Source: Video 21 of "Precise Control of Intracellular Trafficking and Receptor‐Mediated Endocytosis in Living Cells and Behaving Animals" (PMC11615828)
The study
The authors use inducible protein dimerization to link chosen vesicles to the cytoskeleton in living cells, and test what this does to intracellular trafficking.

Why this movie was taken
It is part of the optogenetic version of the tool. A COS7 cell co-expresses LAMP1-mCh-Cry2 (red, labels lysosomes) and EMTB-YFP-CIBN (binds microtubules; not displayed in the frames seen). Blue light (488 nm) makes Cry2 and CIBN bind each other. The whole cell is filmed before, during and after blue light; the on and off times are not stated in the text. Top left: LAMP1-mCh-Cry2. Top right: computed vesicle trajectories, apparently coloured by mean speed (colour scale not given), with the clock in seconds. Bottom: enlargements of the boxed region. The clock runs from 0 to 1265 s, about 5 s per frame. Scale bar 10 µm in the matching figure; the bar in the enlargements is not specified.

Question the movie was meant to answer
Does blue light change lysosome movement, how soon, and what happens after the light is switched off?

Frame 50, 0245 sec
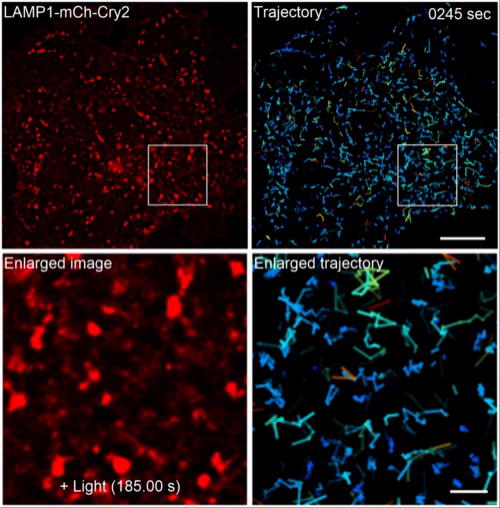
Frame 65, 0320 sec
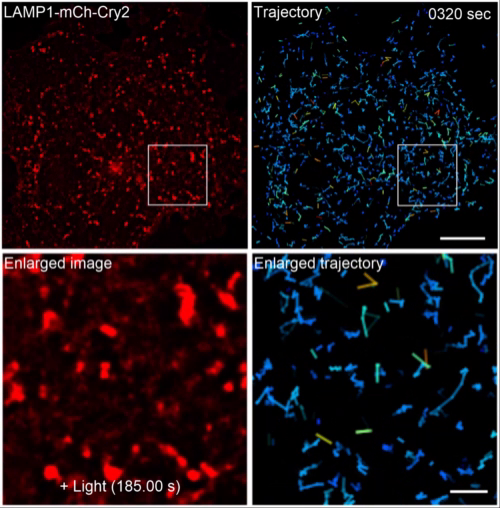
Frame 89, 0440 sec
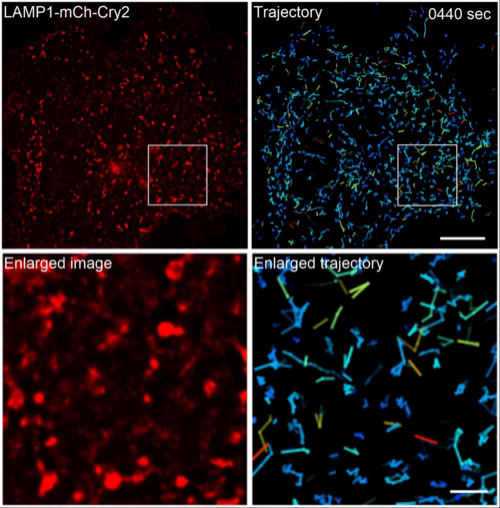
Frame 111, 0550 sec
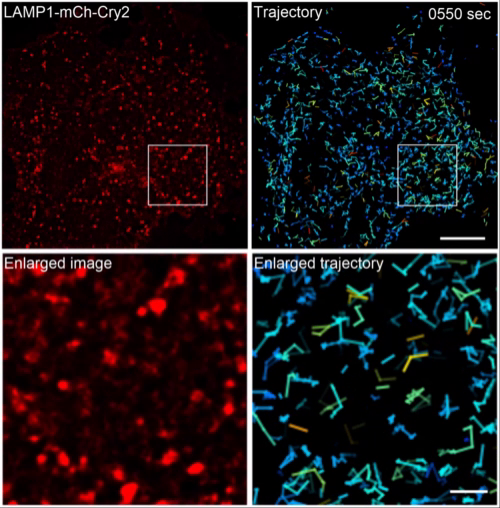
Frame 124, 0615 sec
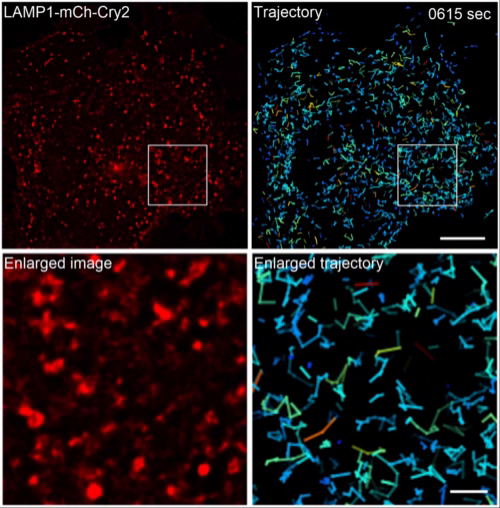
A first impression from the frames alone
Lysosomes regain speed faster than the Cry2-CIBN bond is expected to decay, with no clear lag. Seen or measured in the notes: median 5 s steps rise from about 0.021 to 0.028 µm/s just after light-off and reach about 0.04 by 500 s, a time constant near 80 s. Established: Cry2-CIB pairs usually dissociate in the dark over several minutes. Inference: motility does not simply report the number of bonds. If each lysosome carried a large excess of links, a lag would be expected before any release. Quick, lag-free release suggests that lysosomes sit near a threshold link number, that motor load speeds unbinding, or that the weak point is EMTB exchange on the microtubule. The unseen pause at 365-370 s could hide part of a lag.

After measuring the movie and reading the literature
Lysosome restart is real; "no lag" is unproven
After blue light ends, lysosomes tied to microtubules get moving again within a couple of minutes, as the paper already reports, but the movie appears to skip roughly 20-30 seconds just at light-off, so it cannot show whether they restart without delay.

The tests that the proposed mechanism needs were not possible here: no bond or CIBN signal, no gap-free film of light-off, no Cry2 mutants, no motor inhibition. What follows is about motion only.

When blue light goes off, lysosomes tied to microtubules start moving again, and the first reader's numbers are right. Median speed is 0.023 µm/s late in light, 0.028 just after and 0.040 at plateau; three measures give time constants of 70-89 s on the printed clock. Drift, focus and bleaching do not explain it, and 4 of 4 quadrants recover. Recovery is seen in 3 of 3 Cry2 movies, one cell each, and is the paper's own result: half-time 68.8 s, plotted for six cells in Fig. 3b.

The absence of a lag is a different matter. On the printed clock no lag is needed. But the step across light-off, labelled 5 s, changes the lysosome pattern far more than its neighbours do, and such a jump sits at 6 of 6 light switches in three movies. In this movie it matches 18-32 s of filming, and deliberate 35 s skips read back as 31-39 s. The estimate shrinks when frames further apart are used, so the amount is uncertain. If 30 s are missing, decorrelation and mean speed fit a delay of 27-28 s better than immediate release; median speed does not discriminate. About a fifth of recovery is already there when filming resumes, so any lag here is no longer than the gap.

The other movies disagree. In the local-light movie about 14 vesicles in one cell stay slow for 60-80 clock seconds; in the VAMP2 movie none is seen, and the five-cell mean in Fig. 3d starts rising early. Neither 'no lag' nor 'a lag' can be claimed generally.

CRY2/CIBN release took about 5 min in other cells, so even a corrected half-time of 80-95 s looks faster. Cell type, constructs and light dose differ, and speed need not be proportional to link number. Speed distributions do not separate switch-like from graded release. EMTB exchange is an unlikely weak point, since most EMTB is immobile and irreversible tethers hold TGN38 vesicles for 24 h. Motor load is untested; equal LAMP1 and VAMP2 half-times mildly favour a shared molecular clock.

Seen: recovery, its rate on the clock, and the jump. Inferred: missing time. Untested: any link-number mechanism. What is left beyond the paper is a caution that half-times read from these three movies may carry an unrecorded interval.

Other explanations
1. Threshold number of links, with early bond loss freeing lysosomes: about 30% as an added component. For: plateau comes early if bonds last about 5 min; a mixture of still and free lysosomes fits 11 of 11 time blocks (KS p 0.24-0.99). Against: graded scaling is also acceptable in 9 of 11; bonds were not measured.
2. Motor load speeds unbinding: about 10%. Untested; equal LAMP1 and VAMP2 half-times are mild evidence against.
3. EMTB exchange is the weak point: about 5%. Against: 62.9% of EMTB immobile in FRAP; TGN38 vesicles are still slowed 24 h after 5 min rapamycin. Those are other vesicles and dimerizer. The FRAP recovery time course itself was not measured by me.
4. Tracking, bleaching or focus artefact makes the recovery: about 3%. Against: two independent measures, smooth bleaching, 4 of 4 quadrants, six-cell Fig. 3b.
5. The light-off jump is a refocus or splice with little elapsed time: about 15%. For: estimates fall with frame separation. Against: shift <=0.2 px, unchanged sharpness, and D for frames 72-77 below the one-off prediction.
6. There is truly no lag and the clock is right: about 12%. For: clock-time fits and S26. Against: the jump and the S22 spot.

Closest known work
Nearest: PMC11615828 (source, opened) has the recovery and its half-time; only the comparison with bond decay and the missing-time caution are left.
PMC5309899 (opened): CRY2/CIBN recruitment <10 s, dissociation about 5 min at plasma membrane and mitochondria; protein release, not organelle motion; other cells.
PMC7735757 (opened): Cry2/CIB1 recovery over ten times slower than iLID and Magnets; no vesicle motility.
PMC9763335 (opened): CRY2 clustering of synaptic vesicles in worms, recovery tau 6.35 min fitted as plateau then association; not a microtubule tether.
PMC9314359 (opened): LAMP-mCherry-CRY2 with TOM20-CIB; reversal checked only at 24 h.
PMC5601944 (opened): CRY2 cluster dissociation; no CRY2-CIBN off time in passages read.
PMC10393062 and PMC9062429 (opened): nothing usable on off time. Three further kinetics papers tried were not in the open collection.

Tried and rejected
Mixture versus graded speeds: undecided, mixture fits 11 of 11 and graded 9 of 11 blocks. Delay versus exponential on the printed clock: no delay needed by three of four measures. S22 lag: delay 62±7 s, tracking agrees, but about 14 vesicles in one cell, noisy pre-light signal, and vesicles were still slowing at light-off (0.77 px in light, 0.52 in the first 20 s after). S26: no lag by clock, gap estimates inconsistent (57-97 s). S22 dark region is not perfectly flat (1.70 px before, 1.58 in light, 1.70-1.84 after). Duplicate frames 197/198 and 233/234 lie outside the window.

